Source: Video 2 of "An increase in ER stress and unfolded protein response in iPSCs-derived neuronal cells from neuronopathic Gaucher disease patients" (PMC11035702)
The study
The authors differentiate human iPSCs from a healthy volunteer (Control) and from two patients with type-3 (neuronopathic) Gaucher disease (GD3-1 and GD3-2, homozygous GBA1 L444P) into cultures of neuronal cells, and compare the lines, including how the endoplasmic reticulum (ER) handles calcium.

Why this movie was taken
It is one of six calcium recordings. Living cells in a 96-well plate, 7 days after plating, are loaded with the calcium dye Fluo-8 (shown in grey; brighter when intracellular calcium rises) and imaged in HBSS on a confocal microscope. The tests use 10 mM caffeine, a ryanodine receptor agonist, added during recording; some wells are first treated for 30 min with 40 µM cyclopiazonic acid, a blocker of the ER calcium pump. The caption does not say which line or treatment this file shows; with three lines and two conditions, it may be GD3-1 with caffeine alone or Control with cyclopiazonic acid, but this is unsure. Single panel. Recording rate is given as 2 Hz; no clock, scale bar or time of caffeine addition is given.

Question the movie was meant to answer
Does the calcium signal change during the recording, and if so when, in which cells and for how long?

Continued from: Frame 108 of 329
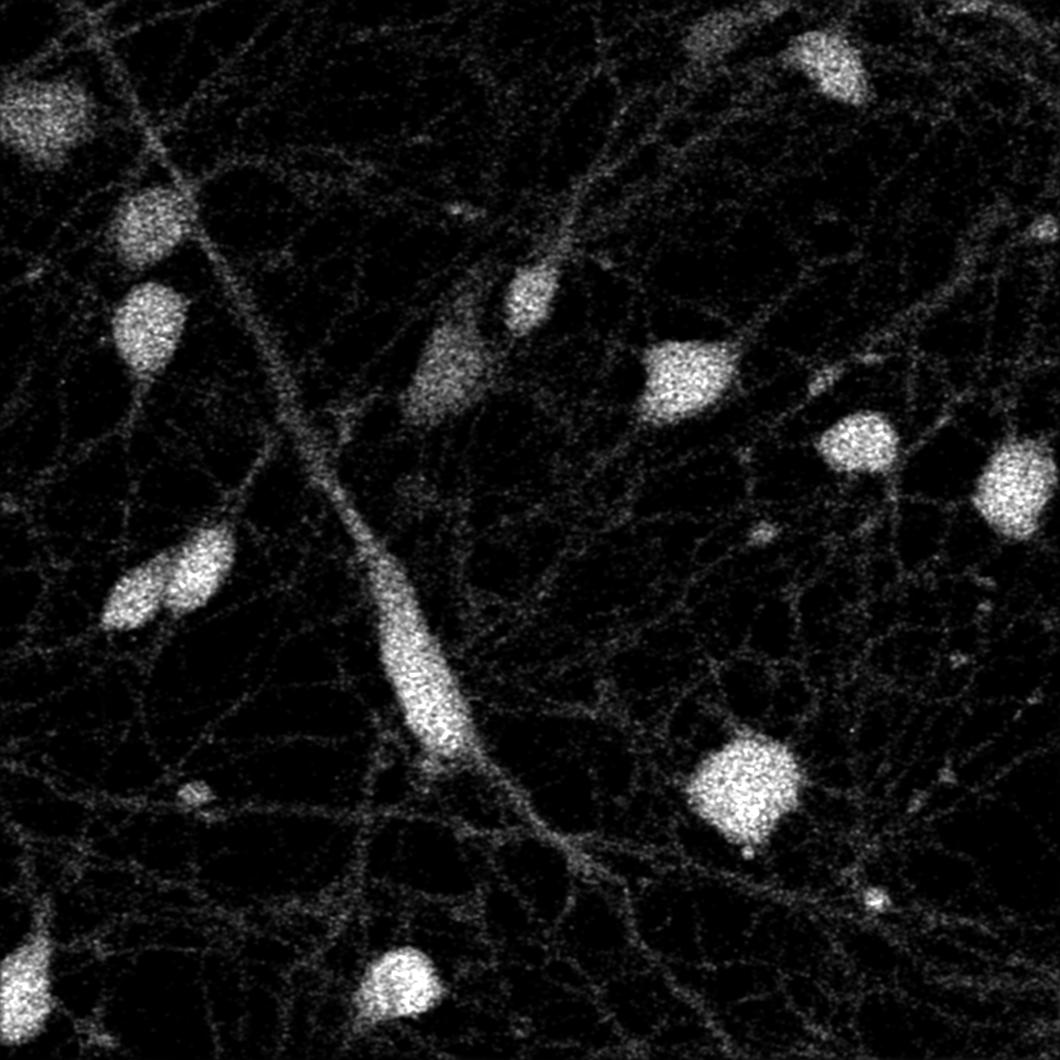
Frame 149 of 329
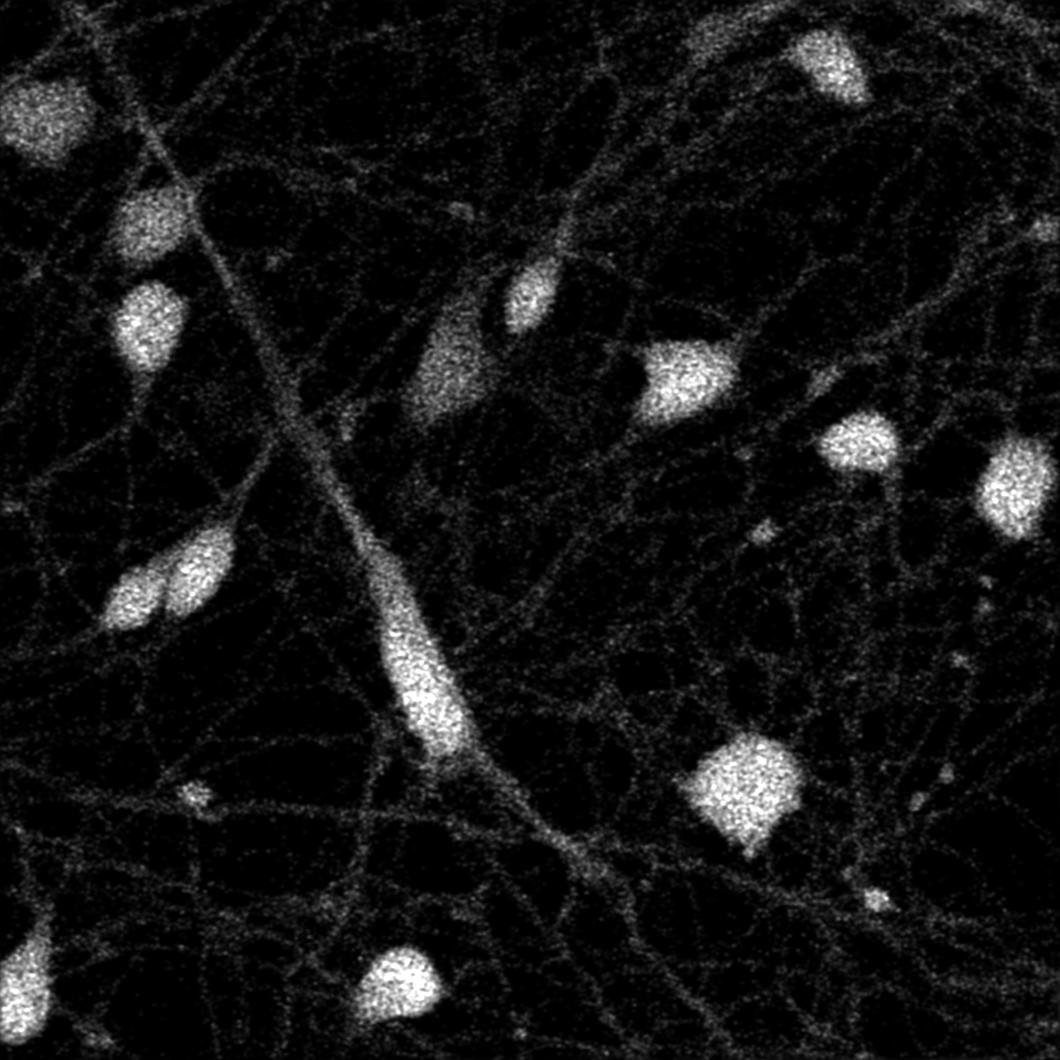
The spindle-shaped neuron produces a second, smaller calcium rise of its own. Its soma climbs from about 57.5 s to a peak near 62.5 s, some 4-5% above the level it had just reached, and its long process rises by a similar amount at about the same time. Both are back near baseline by about 71 s. Soma and process rising together in one cell, with no shared rise in its neighbours, fits a cell-wide input such as a spell of firing better than focus, though the event is small.

The large round soma meanwhile finishes its recovery to within about 3% of its starting level, and the other somata and the neurites settle to about 1-2% above theirs. The broad tapered soma stays faint.

The culture-wide rise has therefore been cleared almost completely, with no plateau. If SERCA were blocked and empty stores were activating STIM-Orai entry, as in many other cells, that entry must be small or matched by plasma-membrane extrusion.

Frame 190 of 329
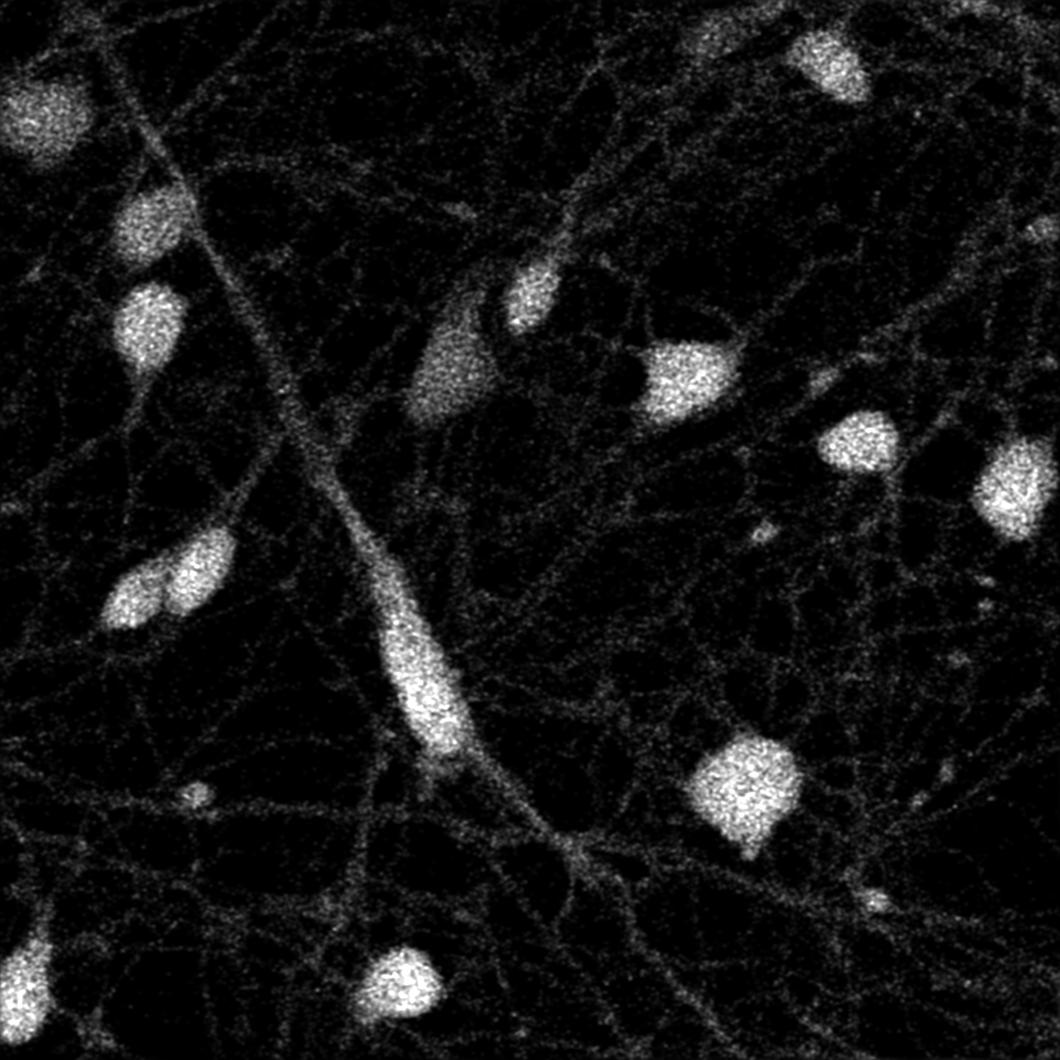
The neurons are quiet over these 20.5 s, to about 94.5 s, with cytosolic calcium steady within a few percent of where it began. The large round soma and the spindle-shaped cell, each of which had raised its calcium independently, stay flat, as do the angular cell, the paired somata and the neurites. The broad tapered soma remains faint.

The residue of the early shared rise is nearly gone, so calcium entry and ER leak are again balanced by removal. The individual rises were thus discrete episodes separated by rest, not a regular fast oscillation of the kind that overfilled stores or leaky ryanodine receptors can produce in other cells. If this is a Gaucher line, exaggerated release is not evident here; a SERCA-blocked or healthy culture would look just as quiet.

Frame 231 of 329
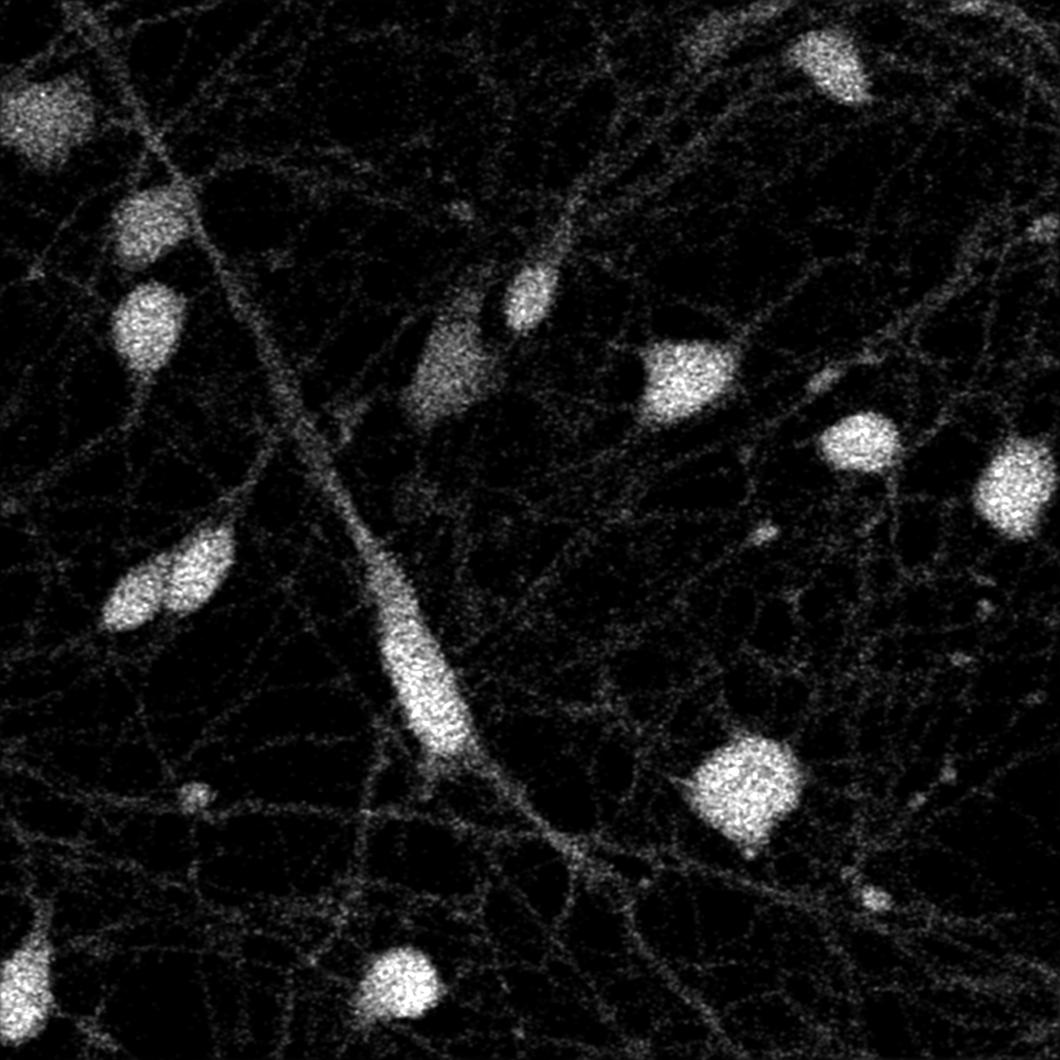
The neurons stay quiet for another 20.5 s, to about 115 s. The angular cell, the spindle-shaped cell, the large round soma, the paired somata and the neurite mesh all hold within about 3% of their starting levels. The broad tapered soma varies by a few percent with no trend.

If caffeine went in during the disturbance in the first 10 s, the drug has now been present for well over a minute without a delayed or secondary shared release. ER stores that were refilling in its presence would be expected to leak through open ryanodine receptors, so a steady cytosol suggests that leak and removal have come into balance. Depleted stores after SERCA block would settle in the same way. The stable bright somata also show little net bleaching.

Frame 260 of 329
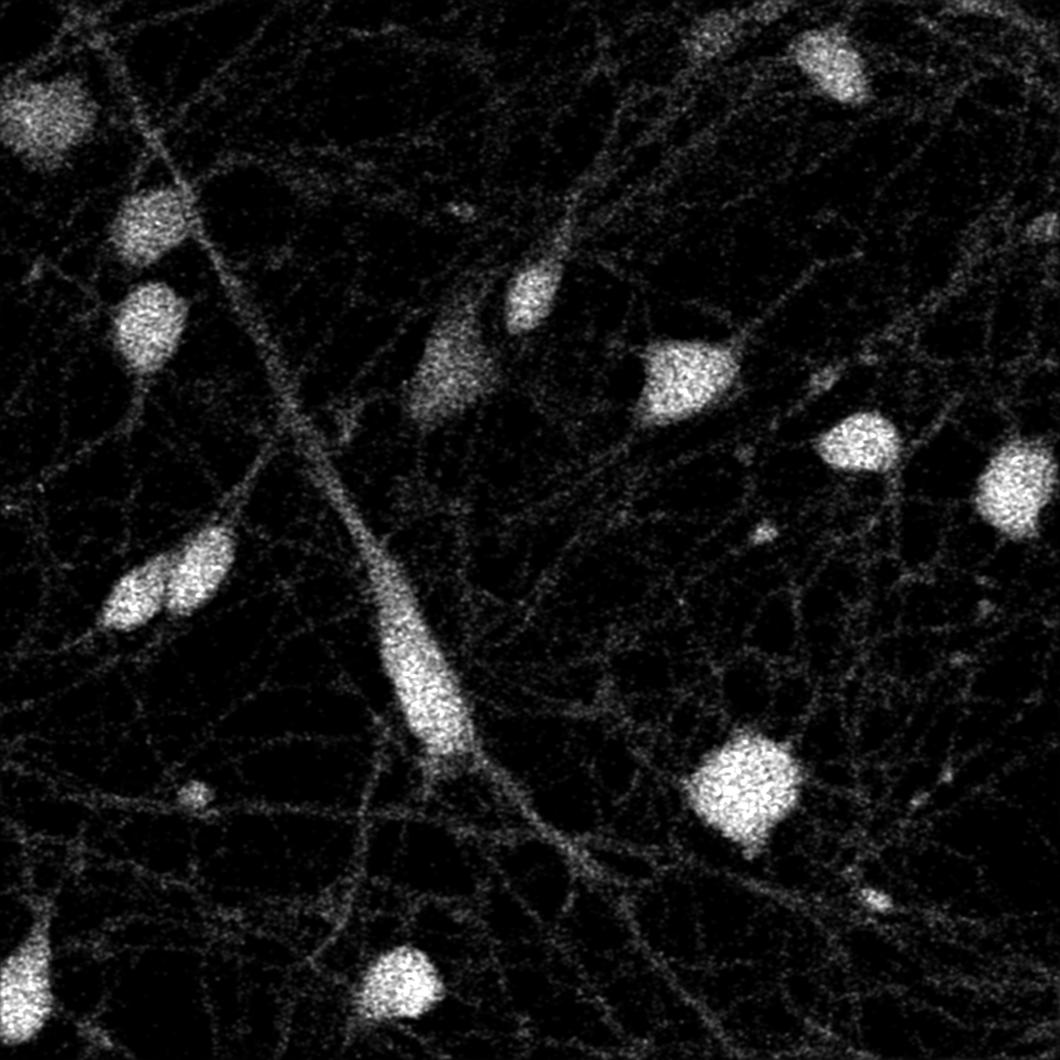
Two neurons raise their calcium separately within this interval. The smaller of the paired somata, the one farther from the spindle-shaped cell, starts to brighten at about 116.5 s and peaks near 122.5 s, about 18% above its starting level. It then falls to about 12%, where it hesitates. Its touching partner does not change, so the two cells are not strongly coupled for calcium, and a focal shift is ruled out as the cause.

The large round soma begins its second rise at about 122 s and is about 10% above its starting level by 129.5 s. It starts as the other cell peaks, but with only one such pairing this may be coincidence. The angular cell, the spindle-shaped cell and the neurites stay flat, so no network burst is occurring. Firing, store release or entry could drive each slow rise; caffeine is also known to block adenosine receptors and phosphodiesterases, which can raise excitability.

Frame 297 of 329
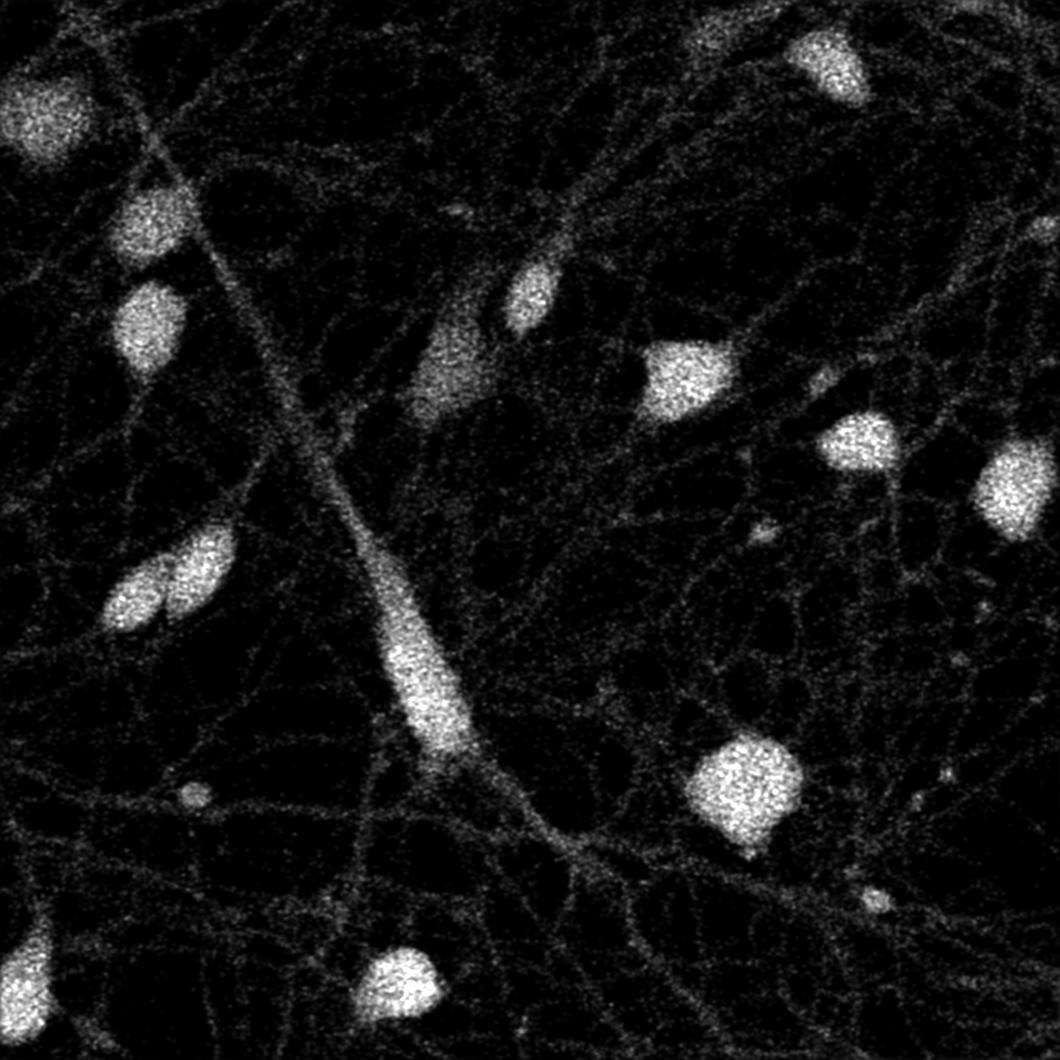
The two active neurons finish their calcium rises and recover. The large round soma peaks at about 131 s, close to 11% above its starting level, much the same height as its first transient some 86 s earlier, and falls by half its rise in about 7 s. By 148 s it is about 4% above. The smaller paired soma falls unevenly from about 12% to 4-5%, pausing on the way as if calcium were being supplied in more than one pulse.

The repeat at similar size in the large round cell shows that whatever calcium source it uses was still available, or had been restored. If SERCA is blocked, that points toward entry from outside; if not, refilled stores could supply it. The other somata, including the partner of the paired cell, and the neurites stay within about 3% of baseline.

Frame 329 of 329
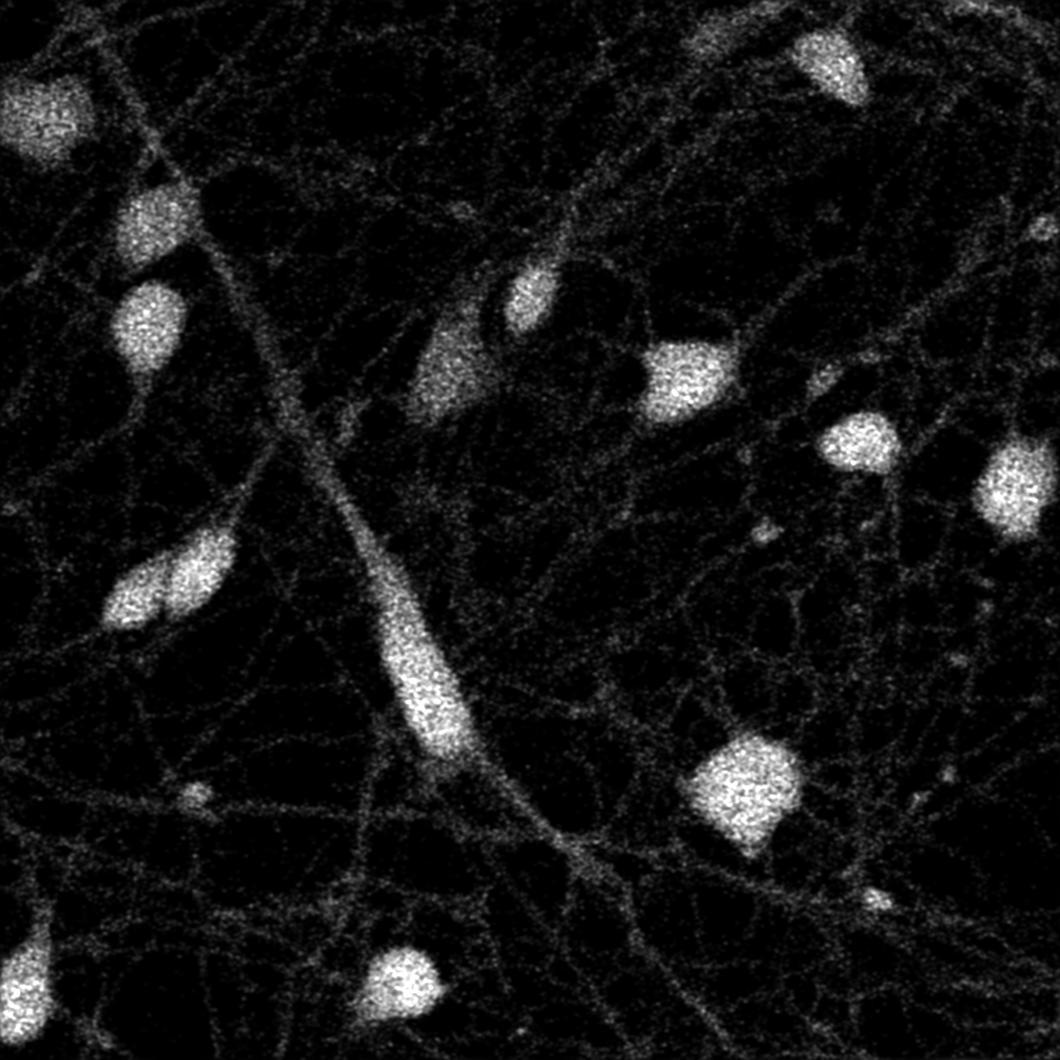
The neurons end the recording, at about 164 s, close to their starting cytosolic calcium. The large round and smaller paired somata complete their recovery, and the spindle-shaped cell makes one more small rise, about 4-5% in soma and long process together, peaking near 154 s and mostly cleared by the end. The broad tapered soma stays faint, without a rise.

The answer for this patch is a weak shared rise early on, then separate slow transients in three neurons. If the disturbance at about 6-11 s was the caffeine addition, little ER calcium was released. Stores drained by cyclopiazonic acid, few functional ryanodine receptors or poorly filled stores could each explain that. Only two of the six recordings show large shared rises. If those are the two Gaucher lines given caffeine alone, this one is a Control culture or a pump-blocked one, but that is inference, and flatness alone cannot identify the line. Retained shape and dye argue against cell death.

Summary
These neurons keep cytosolic calcium low by balancing entry and ER leak against extrusion and, unless it is blocked, SERCA uptake into the ER. Caffeine opens ryanodine receptors, so a filled store should release calcium and brighten Fluo-8 in somata. Cyclopiazonic acid lets leak drain the store, leaving caffeine little to release.

The cells rested steadily until about 6 s. From 6 to 11 s the whole culture was displaced and its somata jumped up and then down by 5-18%, a mechanical disturbance that probably marks the liquid addition. Back in position, most bright somata rose gradually by 3-9% and the neurites by about 12%, cresting at 17-18 s. Half of the neurite rise was gone by about 35 s, and nearly all by 70-75 s. Three neurons then had slow rises of their own: the large round soma at about 45 and 131 s, the smaller paired soma at about 122.5 s, and the spindle-shaped cell at about 26, 62.5 and 154 s. The broad tapered soma never rose clearly. No synchronous burst followed, and all cells ended near their starting calcium.

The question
Yes, the calcium signal changes, but weakly. A small shared rise runs from about 11 s to about a minute in most bright somata and in the neurites, and separate transients of 4-18%, lasting roughly 10-40 s, occur in three cells. No large emptying of the ER occurs. Two of the study's other recordings brighten over the whole field by about 80-105%, with some somata several-fold, so the assay can show strong release.

The cause of the shared rise is open. Its size in neurites and its steady position make focus unlikely as the whole explanation, but slow settling after the addition could contribute. Weak store release, calcium entry or a dye effect are possible. The movie does not show which line or treatment this is. Only two of the six recordings respond strongly; if these are the two Gaucher lines given caffeine alone, this one is Control or pump-blocked, which is inference from the pattern.

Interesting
The large round neuron gave two similar transients about 86 s apart, while its neighbours stayed flat. Spike trains, store release or entry could each do this. The events are certain, their source is not. Repeating them in calcium-free medium, with tetrodotoxin, and with a ryanodine-receptor blocker would separate the three.

One of two touching somata rose by about 18% while its partner did not change. They probably lack strong coupling for calcium, and may be different cell types or stages. A dye-coupling test and staining afterwards would help.

The early shared rise was larger in neurites than in somata, whereas caffeine in cultured hippocampal neurons raised calcium less in dendrites than in the soma (PMC9795003). Entry may therefore contribute, though percentages in dim neurites are uncertain. Adding caffeine-free liquid to a matched well, with a ratiometric dye and z-stacks, would show how much is drug and how much is disturbance.

